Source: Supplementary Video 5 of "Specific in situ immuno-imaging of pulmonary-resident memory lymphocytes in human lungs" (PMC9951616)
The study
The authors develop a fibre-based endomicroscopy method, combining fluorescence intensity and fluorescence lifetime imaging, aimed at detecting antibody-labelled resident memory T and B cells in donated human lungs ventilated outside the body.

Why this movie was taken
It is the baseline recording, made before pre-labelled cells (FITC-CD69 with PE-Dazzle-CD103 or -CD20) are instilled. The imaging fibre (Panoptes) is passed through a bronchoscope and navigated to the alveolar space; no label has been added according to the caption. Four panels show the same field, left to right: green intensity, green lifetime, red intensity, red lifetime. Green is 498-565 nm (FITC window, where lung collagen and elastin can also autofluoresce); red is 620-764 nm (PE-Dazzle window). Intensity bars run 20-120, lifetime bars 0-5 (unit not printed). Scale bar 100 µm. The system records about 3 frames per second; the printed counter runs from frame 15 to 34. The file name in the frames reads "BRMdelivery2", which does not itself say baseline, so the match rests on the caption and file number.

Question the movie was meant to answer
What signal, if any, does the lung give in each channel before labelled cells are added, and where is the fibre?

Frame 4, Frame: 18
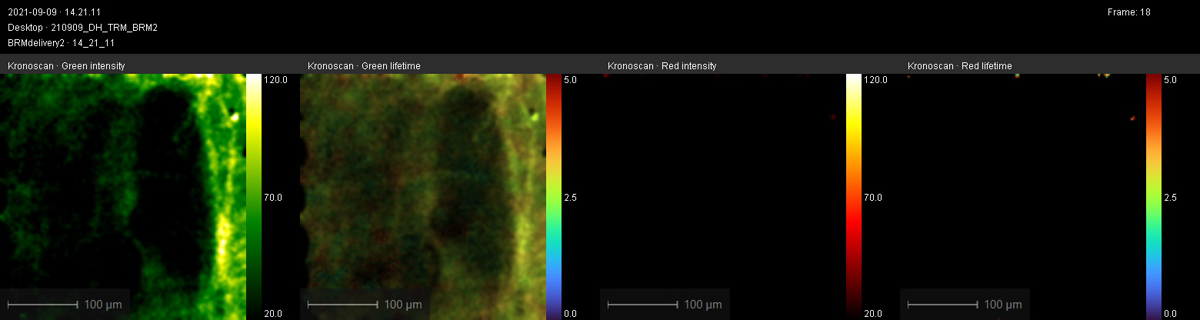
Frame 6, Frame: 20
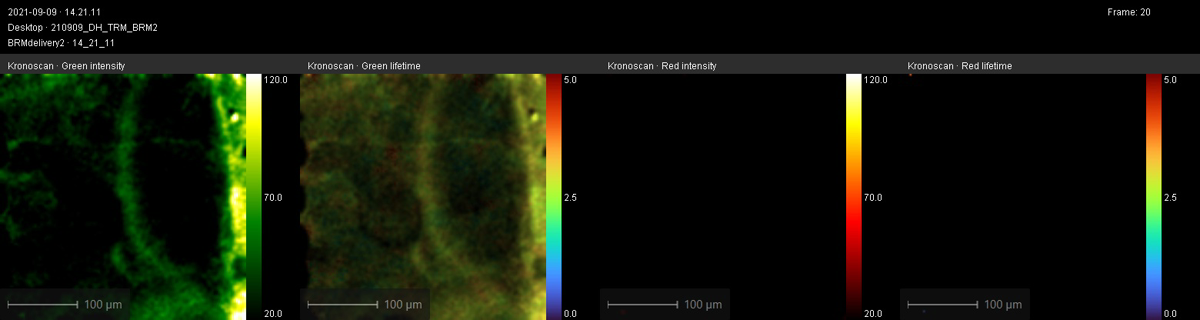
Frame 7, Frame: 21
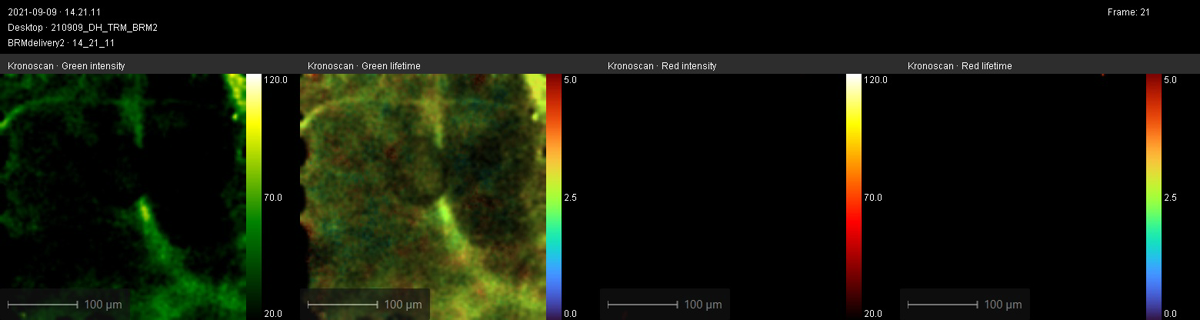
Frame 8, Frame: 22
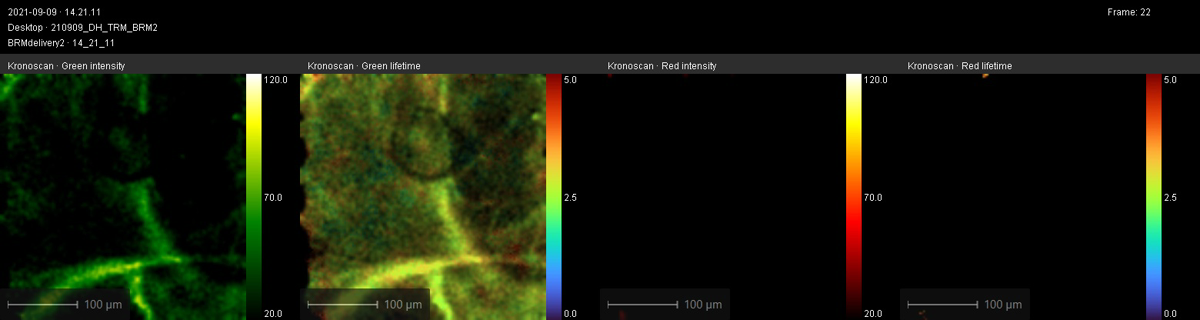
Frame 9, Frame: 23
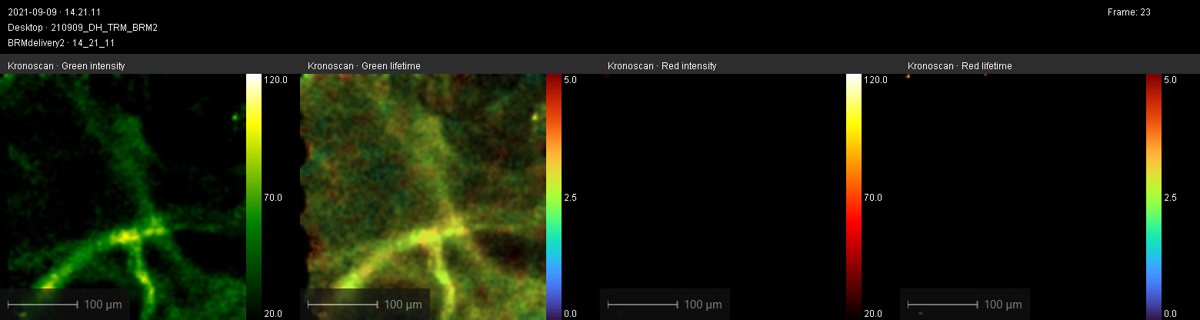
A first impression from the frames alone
A dark-rimmed disc slides over a septum, interrupts it and may displace its image: possibly a bubble or droplet on the air-facing surface. Seen: a disc about 90 µm across with a thin dark rim lies beside the wall at clock 20. At 21-22 it sits in a clean gap in that wall, and at 23 it is almost gone with more wall uncovered. Its interior is not empty: at clock 22 a faint patch lies inside the rim, off the line of the wall. Known: a curved air-liquid interface refracts light, so a bubble or droplet would have a dark rim and could shift what lies behind it. Inference: the patch may be the missing wall piece seen displaced through a lens-like bubble or droplet. That would mean liquid lies on this alveolar surface, from lavage, oedema or instilled fluid, which matters for delivering cells or antibody. A neighbouring alveolus at another depth is less likely because the disc appears to move along the wall as well as with it.

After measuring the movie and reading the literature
Probable air bubble crosses the baseline lung view
In one recording of a donated ventilated lung, a dark-rimmed disc about 0.09 mm wide, most likely an air bubble in fluid at the fibre tip, passes over an alveolar wall, hides part of it for two frames and then uncovers it.

What was not tested comes first. Nothing here measures gas against liquid, the interior patch was not matched as a copy of the missing wall, and the ring score does not carry over to other movies: Video 9's obvious large bubble scored 0.8 while random fields there reached 14. All numbers concern one event in one movie.

The disc is real. About 94 µm across when best seen (clock 22), it lies left of a septum at clock 20, over it at 21-22, and is leaving at 23. Rim contrast in the two near-complete frames is 6.4 and 8.0, against at most 2.7 in 40 random fits in disc-free frames. The radius is reliable only at clock 22.

In 2 of 2 of those frames the wall is interrupted: its brightest pixels fall from about 135-153 to 50-104 within the disc and recover below; by clock 24 it is continuous. A broad patch appears inside the disc in both frames, 24-28 µm from the wall line and toward the disc centre, but not in the one frame with the disc beside the wall. A diverging air-in-water lens could do this; that cause is inferred.

The disc seems to slide relative to tissue, but less cleanly than first claimed. In the first step its vertical motion equals that of the upper tissue block; only 10-13 px sideways is relative. The second step gives a similar sideways slip; the third relies on a rim read by eye and assumes the same disc.

Of five other movies opened, one, Video 9, from the same day and session folder, shows similar discs by eye, shortly before, during and after green fluid floods the field. None was seen in sampled frames of Videos 6, 8 and 10; Video 12 opens with an uncounted dark rounded edge. The detector failed on the known disc, so absences are visual only.

Best reading: an air bubble in fluid at the fibre tip, about 75%; a droplet is the main rival. Fluid is plausible because the file is stamped 14:21, 34 minutes after the 13:47 delivery file of that session, though segments were varied. Its date differs from the pre-labelled Videos 6 and 8, so its role as their baseline deserves a question.

The paper's text, Figures 5 and 6, and supplement text do not report it. PMC13294411 names air bubbles in alveolar fluid under endomicroscopy. What remains is one ordinary example: apparent septal gaps in such videos can be optical.

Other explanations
1. Liquid droplet on the air-facing surface (about 12%): for, it too refracts and would have a dark rim; against, only by analogy with Video 9, where discs are dark in bright fluid, as air would be. This movie alone cannot separate them. 2. Neighbouring alveolus or alveolar mouth at another depth (about 8%): for, alveoli are round, tissue deforms unevenly, and the disc's vertical motion in the first step equals that of the upper tissue block; against, its position changes from left of the wall to over it to right of it in three steps, and the rim is darker than both sides. 3. Debris, mucus or cell (about 3%): against, 94 µm is too large for a macrophage and the disc is no brighter than its surroundings when off the wall. 4. Display, fibre or splice fault (about 2%): against, fixed fibre defects at the right edge stay put while the disc moves.

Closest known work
PMC13294411 (opened by keyword; figure not viewed): confocal endomicroscopy in ventilated patients; a legend states 'alveolar filling with fluid and air bubbles (white arrows)'. Same: air bubbles in alveolar fluid seen by fibre endomicroscopy. Different: patients with respiratory failure, no septal gap or displaced image in the passage read; it post-dates the source paper. Left as new: at most one example of a bubble hiding a septum and perhaps shifting its image. PMC7485201: no match for bubble or air. PMC7202624: no match for bubble, fluid or artefact. PMC12251131: uninformative and motion frames, no bubble passage. PMC7813943 (abstract only): mentions small air bubbles in alveoli in ventilator injury. Refraction at bubbles is established optics.

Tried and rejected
Two blind whole-frame ring detectors: one timed out without output; the other missed the plain disc at clock 22 and gave its highest scores elsewhere, so neither is used. The local ring score separates disc from background only within the main movie. A first detector marked a faint ring-like spot near (40,68) px at clocks 27-34 with scores as high as the disc (up to 8.9, R 18 px); it stays in place on still tissue and was not explained. Breath-linked return, one of the first reader's refuters, could not be tested: about 7 s of film and one visit, with no return by eye in the 11 later frames. Whether the disc joins neighbouring septa was judged by eye only.

